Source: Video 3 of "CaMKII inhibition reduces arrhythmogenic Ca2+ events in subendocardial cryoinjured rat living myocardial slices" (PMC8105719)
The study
The authors cut 300 µm slices from the inner (subendocardial) or outer (subepicardial) left ventricular wall of male Sprague-Dawley rats, injure some with a 3 mm steel rod cooled on dry ice, culture them stretched and paced at 1 Hz for 24 h, and image calcium in tissue bordering the injury.

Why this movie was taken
It is the cryoinjured example, paired with a movie of an uninjured control slice. The slice is loaded with the calcium dye Fluo-8 (shown in orange-yellow, brighter when calcium is higher). It was conditioned for 2 min with 4–6 Hz field stimulation and 1 µM isoproterenol, and recording was made after stimulation, at 37°C, with BDM and blebbistatin to reduce motion. Single widefield view, 10× objective; the cryoinjury is on the left, below the scale bar. Recorded at 100 frames/s, playback 24 frames/s; no clock is shown. Scale bar 100 µm. The caption does not say which wall region the slice is from.

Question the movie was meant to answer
After rapid pacing stops, does calcium change in the tissue beside a cryoinjury, and if so where, when and how does any change spread?

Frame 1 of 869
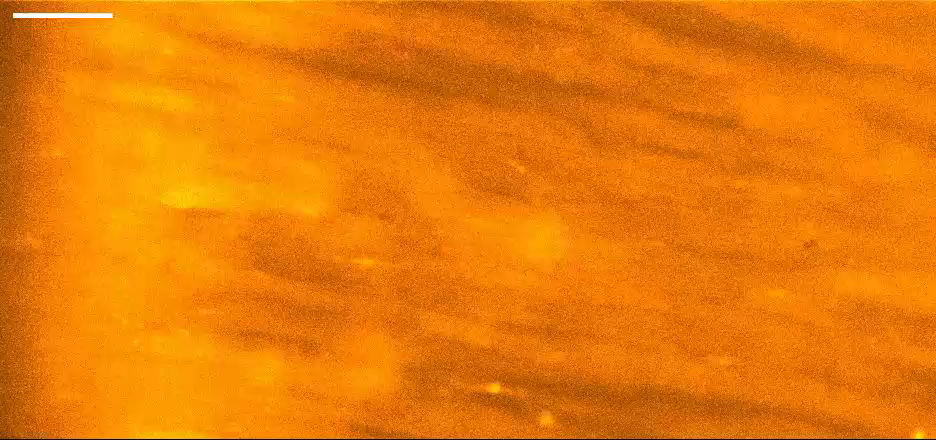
This is a sheet of living ventricular muscle in which myocytes, joined end to end by gap junctions, lie in parallel bundles, visible here as long streaks with dimmer gaps that are probably clefts, vessels or poorly loaded cells. Normally each action potential opens L-type calcium channels, and the entering calcium triggers ryanodine receptors to empty part of the sarcoplasmic reticulum (SR). SERCA and the sodium-calcium exchanger then restore low diastolic calcium. Rapid pacing plus isoproterenol is known to load the SR by raising calcium entry and SERCA uptake, so once stimulation stops, an overfilled store may release calcium without a trigger. The experiment asks whether myocytes beside the cryoinjury do this, and whether release stays within cells or recruits neighbours.

At this moment, Fluo-8 is brightest in a broad band of tissue bordering the injury, including one elongated, roughly myocyte-sized patch, and weaker and patchier farther into the muscle. The dim strip at the injury side is probably killed tissue that holds little dye. Border-zone cells may therefore have raised resting calcium or be partway through a release, but Fluo-8 is not ratiometric, so uneven loading or out-of-focus light could give the same gradient. Only change over time can separate these.

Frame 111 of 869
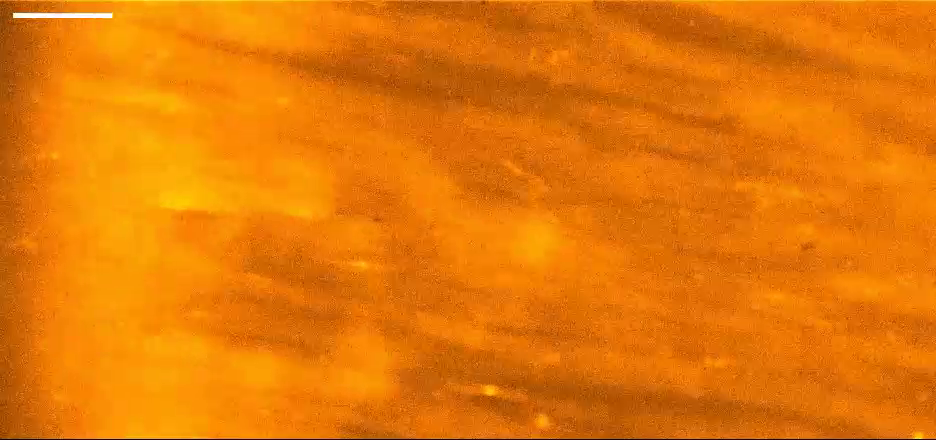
The muscle is beating as one sheet, rapidly and regularly. Fluo-8 has risen and fallen 14 times across the whole field, with an upstroke about every 7.8 frames, and calcium is falling again now. Border and remote myocytes brighten within the same one or two frames with no visible front. A diffusing calcium wave, known to travel at about 0.1 mm/s, would need many seconds to cross this roughly 0.9 mm field, so action potentials probably open L-type channels and trigger SR release everywhere at once. The tissue jerks about 10 µm with each beat, so some crossbridges still cycle despite BDM and blebbistatin.

This steadiness makes the beats very probably the tail of the conditioning train, although no stimulus marker proves it. At 10 ms per frame the rate would be about 13 Hz, twice the stated 4–6 Hz. At 20 ms it would be 6.4 Hz, so the movie probably shows every second recorded frame. Times in these notes use the stated rate and may need doubling.

The border band stays brighter throughout but also pulses, which weakens the idea that it was simply caught mid-release.

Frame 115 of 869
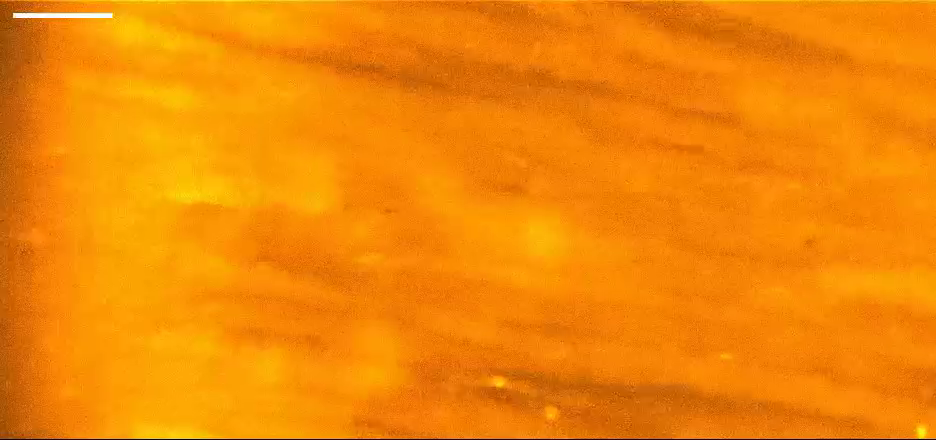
The muscle fires the next tissue-wide calcium transient of its regular train, starting while calcium was still falling from the last one. Fluo-8 is flat for about 20 ms, then rises across border and remote myocytes within about 20 ms more. A rise this fast, with no visible front, fits an action potential opening L-type channels and triggering SR release in cell after cell, and not a slow calcium wave. It comes about eight frames after the previous upstroke, on the beat of the train, so ryanodine receptors and SR stores recover enough to release at this rate. The bundles shift about 10 µm away from the injury with the rise, a residual twitch.

The darker myocytes just inside the border band and farther into the muscle brighten most obviously, while the already bright band gains less. Border cells may start from higher calcium or release less, but dye saturation, the display scale or out-of-focus light could also compress their rise. The strip at the injury side rises only slightly. That fits dead tissue lit by scattered light from live neighbours, although some surviving cells within it are possible.

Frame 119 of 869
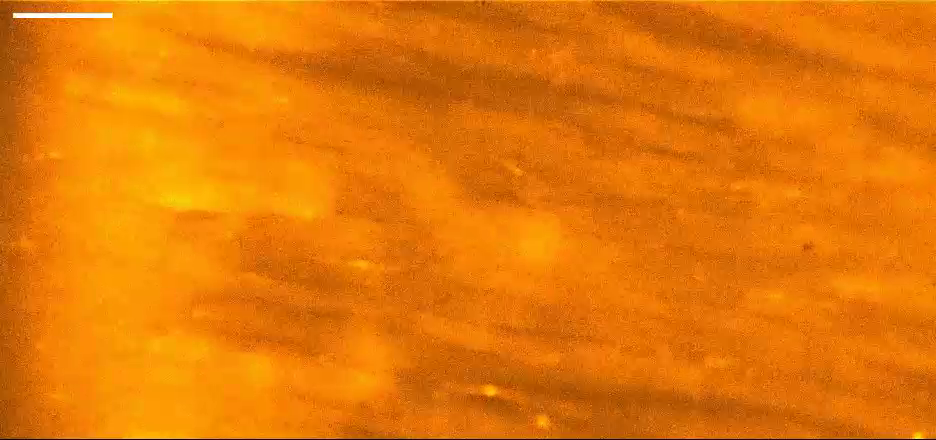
The myocytes are already clearing the calcium they just released. Fluo-8 begins to fall within about 10 ms of the last frame and drops markedly over 40 ms, in border and remote muscle together and with no travelling front. In rat ventricle, SERCA is known to return most calcium to the SR, with the sodium-calcium exchanger removing most of the rest; residual isoproterenol stimulation, by phosphorylating phospholamban, probably speeds this uptake. The synchronous fall supports a tissue-wide triggered beat, and refilling would ready the SR for another release.

Myocytes away from the injury dim most clearly, bringing back the darker streaks, while the border band stays bright. Border cells may clear calcium more slowly or hold more at rest, but the same dye-related limits apply, and 40 ms is too short to show where they settle.

The tissue shifts by roughly 10 µm in places, most visibly toward the injury, probably from residual contraction or the relaxation after it.

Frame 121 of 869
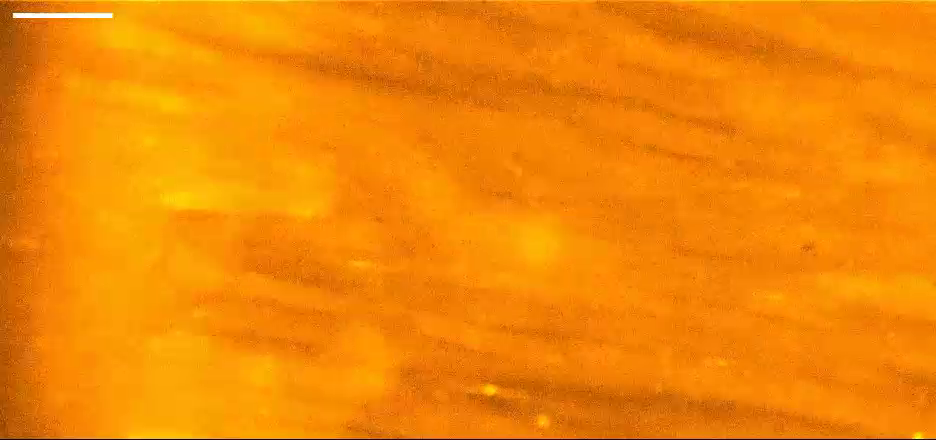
The muscle fires again before it has finished clearing calcium, keeping step with its train. Fluo-8 is already high again across border and remote myocytes 20 ms after the last frame, with no resolvable front. The tissue has not yet moved, so the rise is not a motion effect and calcium leads contraction, as excitation-contraction coupling requires. The injury-side strip brightens slightly with the beat, much less than the muscle, probably from scattered light or a few surviving cells.

This upstroke comes six to seven frames after the previous one, within sampling error of the train's 7.8-frame average. It is the sixteenth evenly spaced beat, not an isolated early one, so a re-entrant or triggered extra beat need not be invoked; late field stimulation is the simpler cause. The short interval still matters physiologically, because each release begins before SERCA and sodium-calcium exchange have finished with the last, which should keep calcium raised between beats and the SR well loaded.

Calcium was cut off mid-decline, so the border band's persistent brightness here says little about its resting level.

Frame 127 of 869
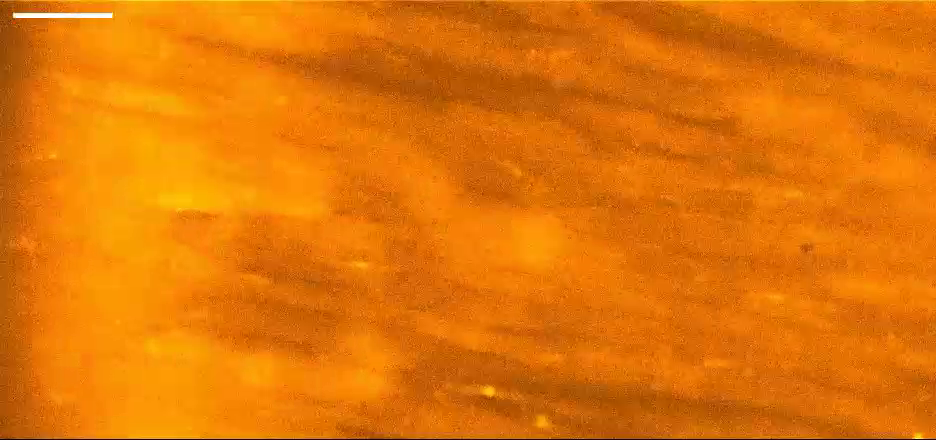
The myocytes are completing this beat and clearing its calcium. Fluo-8 stays high for about 20 ms, then drops clearly over the next 40 ms, with remote muscle and the myocytes just inside the border band falling together and no visible front. This again fits the end of a tissue-wide, action-potential-triggered release, with SERCA and sodium-calcium exchange probably outpacing a closing ryanodine receptor flux.

Bundles shift about 8–10 µm away from the injury while calcium is high, one step after it rose, then return as it falls. That order fits a residual twitch and recoil, though tethered neighbours could also be pulling on any one bundle.

The border band dims only modestly, so it contains some responsive cells or collects light from them; its resting calcium remains unresolved. Calcium has fallen to about the lowest level reached between earlier beats and the next beat of the train is due about now, but none has begun.

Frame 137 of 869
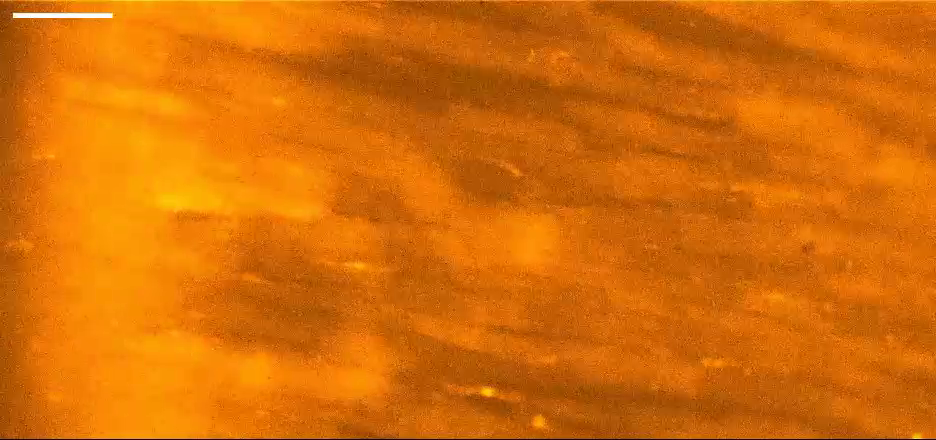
The rapid train has stopped and the myocytes clear its calcium without interruption. Fluo-8 falls most over the first 50 ms, then only slightly over the next 50, in border and remote muscle together. This slowing fits SERCA and sodium-calcium exchange removing less as calcium nears its diastolic level. About 170 ms have passed since the last upstroke, so at least one expected beat is missing. After 16 evenly spaced beats, such an abrupt stop is best explained by the end of field stimulation.

Calcium now settles well below the level it reached between beats. On the displayed scale those troughs stood about a third of the way from this level to the peaks, so rapid pacing had kept calcium raised between beats, a state known to favour SR loading.

The border band falls too but stays brightest, although its decline was not cut short this time. That points to a steady component, yet some remote patches also stay bright, so uneven dye or out-of-focus light is as plausible as raised diastolic calcium. The tissue is almost still, and no local wave breaks the decline.

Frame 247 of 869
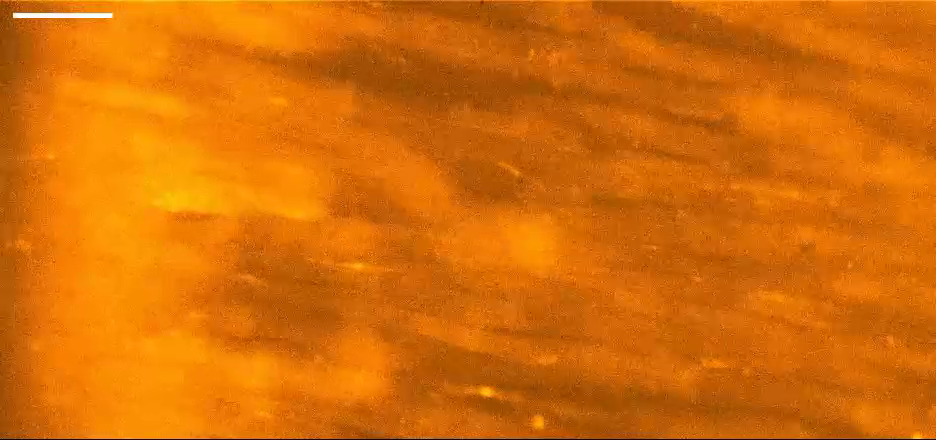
The muscle has entered diastole and release is now local instead of tissue-wide. Clear waves start about 0.4 s after the last beat, and some two dozen begin before this interval ends, spread through the border cells, the mid-muscle and the remote muscle. Each is a Fluo-8 patch about a myocyte wide that runs along the fibres while the cells beside it stay dim. They are probably ryanodine receptor clusters firing one after another from a loaded SR. The quiet period beforehand probably reflects SR refilling and ryanodine receptor recovery.

In the dim myocytes just inside the border band, one release starts partway along a cell and splits into two fronts. One runs a short way back toward the injury and the other about 110 µm away from it, at about 0.3 mm/s. Two fronts from one origin mark a self-propagating wave, and not drift or separate flashes. If frames are really 20 ms apart, the speed is about 0.15 mm/s.

No synchronized beat occurs and the bundles hold still. The border band stays brightest after a second of rest, which supports a steady component but still does not separate diastolic calcium from dye loading.

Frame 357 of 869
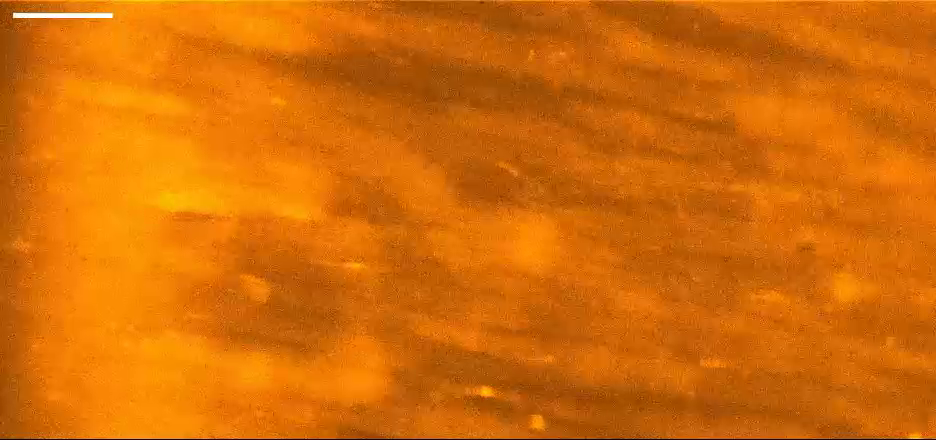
Many myocytes are releasing calcium independently while the sheet stays in diastole. More than twenty new waves start in this 1.1 s, in border, mid and remote muscle, some running toward the injury and others away. Most move at 0.25–0.35 mm/s, or half that if frames are 20 ms apart; the lower range is close to the 0.12 mm/s measured in cells of injured rat hearts (PMC9842683). Calcium from one ryanodine receptor cluster probably triggers the next, and SERCA and sodium-calcium exchange clear it behind the front.

In the mid-muscle one bright wave travels about 200 µm away from the injury, dimming over its last 50 µm. That exceeds a typical rat myocyte, so it may have entered the next cell or lie in a long one. Far from the injury, two waves approach each other along one track and merge near the end of the interval, which drift or a shared electrical signal could not produce.

At the inner edge of the border band the same dim myocyte that released before starts again about 1.4 s later, this time from its injury-side end. Neighbouring cells keep their own timing, so release is not confined to the border or coordinated across it.

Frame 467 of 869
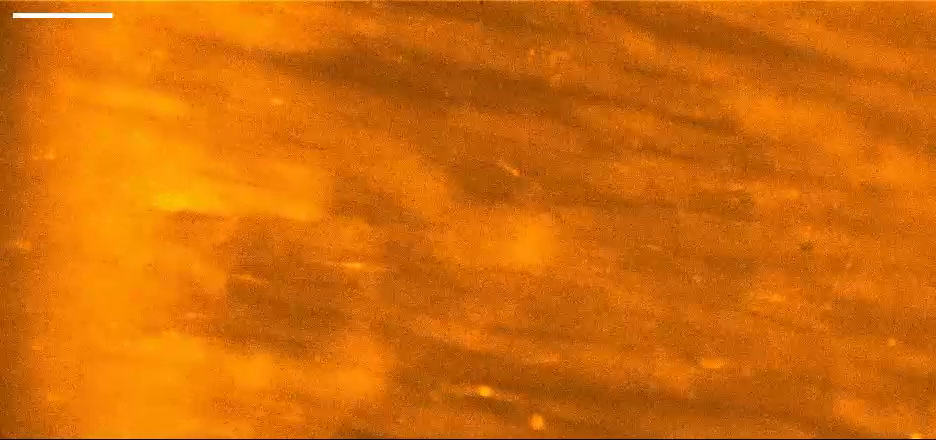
Myocytes keep releasing calcium as separate waves, at a somewhat lower rate than before: about 16 start in this 1.1 s against 23 in the last. They remain spread through border, mid and remote muscle, and the sheet does not beat.

The wave in the dim myocyte inside the border band runs on at about 0.3 mm/s and stops about 170 µm from its start, at the same place as the previous wave there. A fixed stopping point suggests that it reached the cell's end, more than that calcium clearance overtook it. Far from the injury, the two waves that had met vanish together within about 0.1 s. Each had run into SR just emptied by the other, where ryanodine receptors are probably still refractory.

By the end, the inner edge of the border band is releasing again, about 1.2 s after its last start, and the new front has already moved about 40 µm into the dim cell. None of these releases visibly recruits the sheet, and coupled resting neighbours are thought to dissipate the depolarising current of a single cell (PMC6062622).

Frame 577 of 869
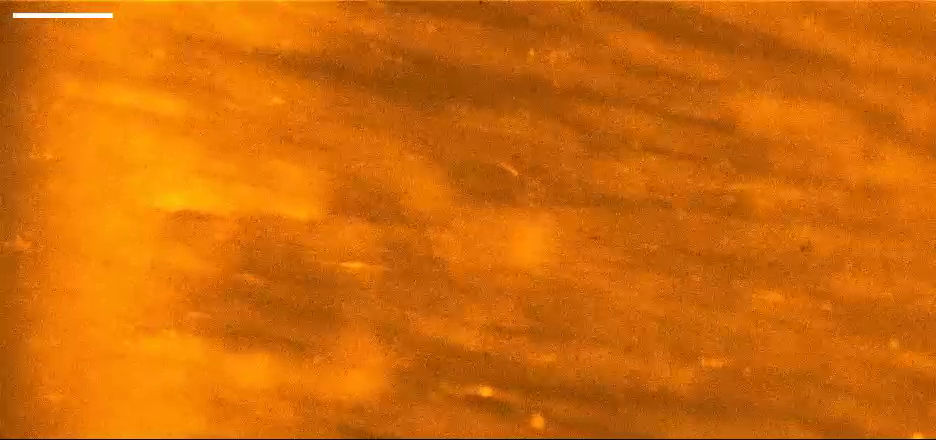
The myocytes keep releasing calcium as separate waves while the sheet stays in diastole, with about 19 new waves spread through border, mid and remote muscle. The wave from the inner edge of the border band crosses the dim myocyte away from the injury at about 0.26 mm/s and stops where the earlier ones stopped. It is the third from this cell, so the cell is releasing repeatedly, probably as its SR refills and its ryanodine receptors recover.

Deeper in the muscle, a bright wave retraces the path, direction and length of one seen about 2.4 s earlier. That cell also has its own start point and its own slower rhythm. Waves on neighbouring tracks run toward the injury past it, and the opposed, laterally offset paths suggest independent starts in different cells, not one front crossing gap junctions. The steady bright spot nearby does not travel, so it is probably dye loading or out-of-focus light.

Release continues to the end of the interval, with several weaker waves starting in the last 0.4 s. Many of these raise Fluo-8 far less than the border-edge wave does, perhaps because those cells lie deeper and out of focus.

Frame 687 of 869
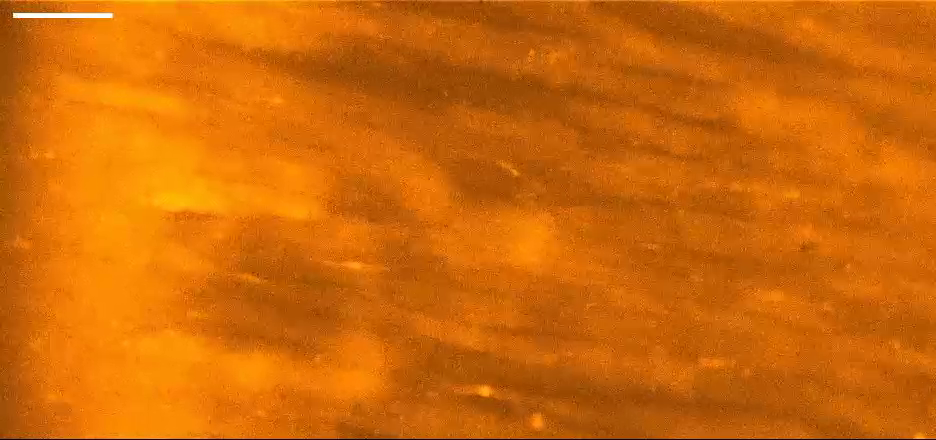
Myocytes are still releasing calcium as separate waves across the whole field, with about 15 new starts and no tissue-wide beat. Far from the injury, a bright, myocyte-wide patch travels more than 100 µm farther from the injury and leaves the field. It lies on the track where two waves collided about 2.4 s before, but this time a single front crosses unopposed. That shape fits a wave in which ryanodine receptors open at the front while calcium is cleared behind it.

At almost the same time, the inner edge of the border band starts its fourth wave, about 1.4 s after its third. The front crosses the dim myocyte to the usual end in about 0.7 s, at 0.23 mm/s, slower than the 0.31 mm/s of its first two. A slower wave could mean less SR calcium behind each release, although one cell cannot show this. The two releases are too far apart for one diffusing wave.

Activity thins toward the end of the interval but does not stop, since four waves start in the last 0.4 s. Waning SR load or isoproterenol stimulation could explain the thinning.

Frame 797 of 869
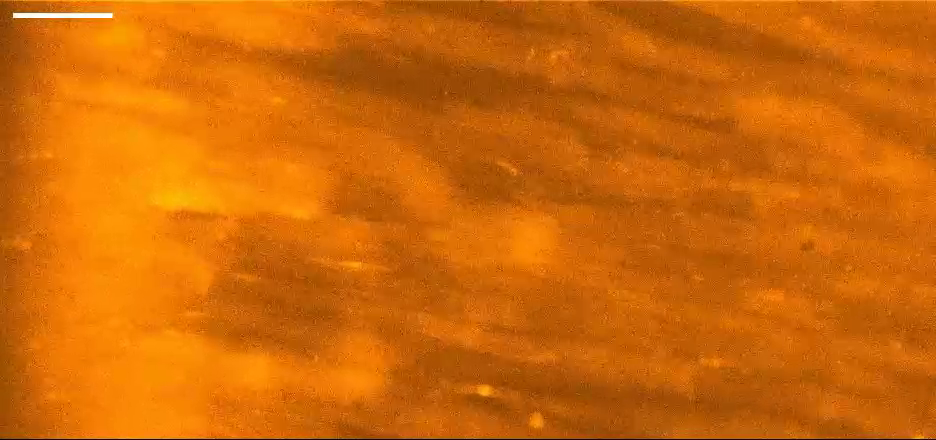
Separate waves continue through border, mid and remote muscle, with about 18 new starts in this 1.1 s, so the sheet is not resting even though it does not beat. Far from the injury, one wave runs about 140 µm away from it while another in a different bundle runs toward it, and several fainter ones cross the mid-muscle. The bundles stay still, which fits releases too few or too electrically loaded by resting neighbours to trigger an action potential.

The cells that release repeatedly are slowing. At the inner edge of the border band, Fluo-8 rises up to a sharp boundary with the dim myocytes and a new front begins to move near the end of the interval. This comes about 1.9 s after the previous start there, against 1.2–1.4 s earlier. Several remote and border cells with their own rhythms show intervals that have also lengthened, in some to about twice their first value. This slowing in separate cells probably reflects a falling calcium load now that pacing is over, or fading isoproterenol stimulation.

The sustained border brightness still cannot be assigned to calcium or dye.

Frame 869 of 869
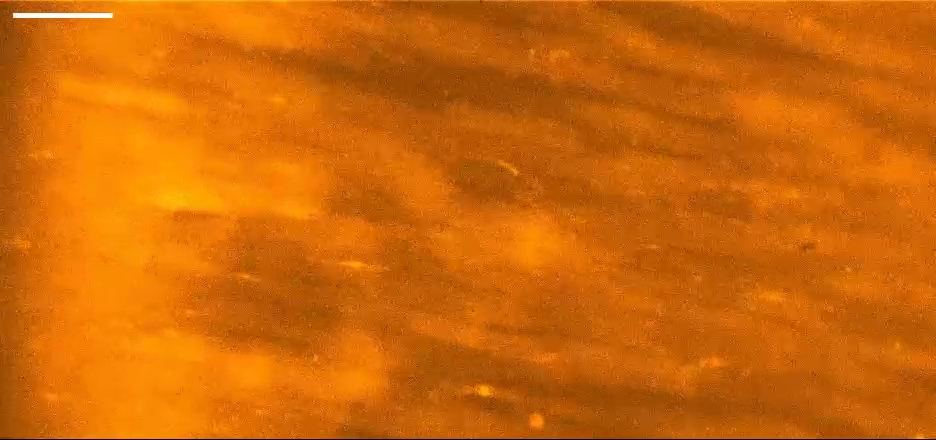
A myocyte beside the border band completes its fifth self-propagating wave, while waves elsewhere carry on. A compact Fluo-8 patch advances along the fibres into the dim cell, away from the injury, at a steady 0.25 mm/s, or about 0.13 mm/s if frames are 20 ms apart. The edge dims behind it, as expected if SERCA and sodium-calcium exchange clear calcium after the ryanodine receptors close.

The patch vanishes about 170 µm from where it started, the same place where all the earlier waves here stopped. That is long for a single rat myocyte but a fixed end point fits a cell boundary, whereas falling SR release would probably stop waves at varying distances. Neighbours stay dim and no tissue-wide transient follows.

A few other waves start in this last 0.7 s, near the border and farther away, and some are still travelling when the recording ends. The movie therefore ends with the sheet electrically quiet but its cells still leaking calcium in turns. It cannot show whether the injury caused this.

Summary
Gap junctions couple ventricular myocytes so that one action potential can trigger calcium release throughout the tissue: L-type calcium entry opens ryanodine receptors on the SR. SERCA and sodium-calcium exchange then lower calcium again. Prior rapid pacing and isoproterenol probably loaded these stores.

In the first 1.2 s, border and remote myocytes fired 16 evenly spaced, near-synchronous transients, one every 7.8 frames, and then stopped abruptly. These are very probably the last paced beats. At the stated 10 ms per frame the rate would be 13 Hz, but at 20 ms it would be 6.4 Hz, and the control movie's train would be 4.0 Hz, both close to the stated 4–6 Hz. The movie probably shows every second recorded frame, so times here may need doubling and speeds halving. Calcium stayed raised between beats and settled lower once they stopped.

From about 0.4 s after the last beat, release became local. Roughly 120 waves followed across border, mid and remote muscle, each about a myocyte wide. Most covered 100–230 µm along the fibres at 0.2–0.35 mm/s. They ran in both directions, sometimes split from one origin, and once two met and vanished. Starts declined from about 20 to 15 per second, and repeatedly active cells slowed.

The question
Yes, calcium changes after rapid beating stops. Isolated waves begin within half a second and continue to the end (frames 157–869), beside the injury and equally far from it. They spread along the fibres, mostly within one myocyte, without visibly recruiting neighbours; the clearest crosses a dim myocyte from the border band's inner edge five times. The earlier tissue-wide transients (before frame 125) fit electrical spread, and no synchronized beat follows them.

The uninjured control slice also shows travelling waves after its train, but far fewer: about 20 were detected in a slightly shorter time with the same threshold. This points to more release in the injured slice. However, these are single slices with different signal strength, so the movies alone cannot attribute the difference to injury. Waves in the bright border band may also be missed because the display is near saturation there.

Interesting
1. Single sites released repeatedly, each with its own rhythm, and the intervals lengthened, at the border edge from about 1.2–1.6 s to 1.9 s. Falling SR load or fading isoproterenol stimulation could cause this. The repetition and slowing are fairly certain, the cause is not. Caffeine pulses to measure SR content and continuous isoproterenol would separate them.

2. Waves in neighbouring cells kept different timing although paced beats had reset all of them together. Resting neighbours may absorb each cell's depolarising current, or the waves may be too scattered to add up. The lack of synchrony is clear, its cause is not. Simultaneous voltage and calcium mapping, with gap junctions partly blocked, would test it.

3. The border band stayed brightest even in diastole. Surviving cells may hold more calcium, or injured tissue may retain more dye or give more out-of-focus light. The brightness is certain, its meaning is not. Ratiometric dye, confocal sectioning and a viability stain would distinguish these.

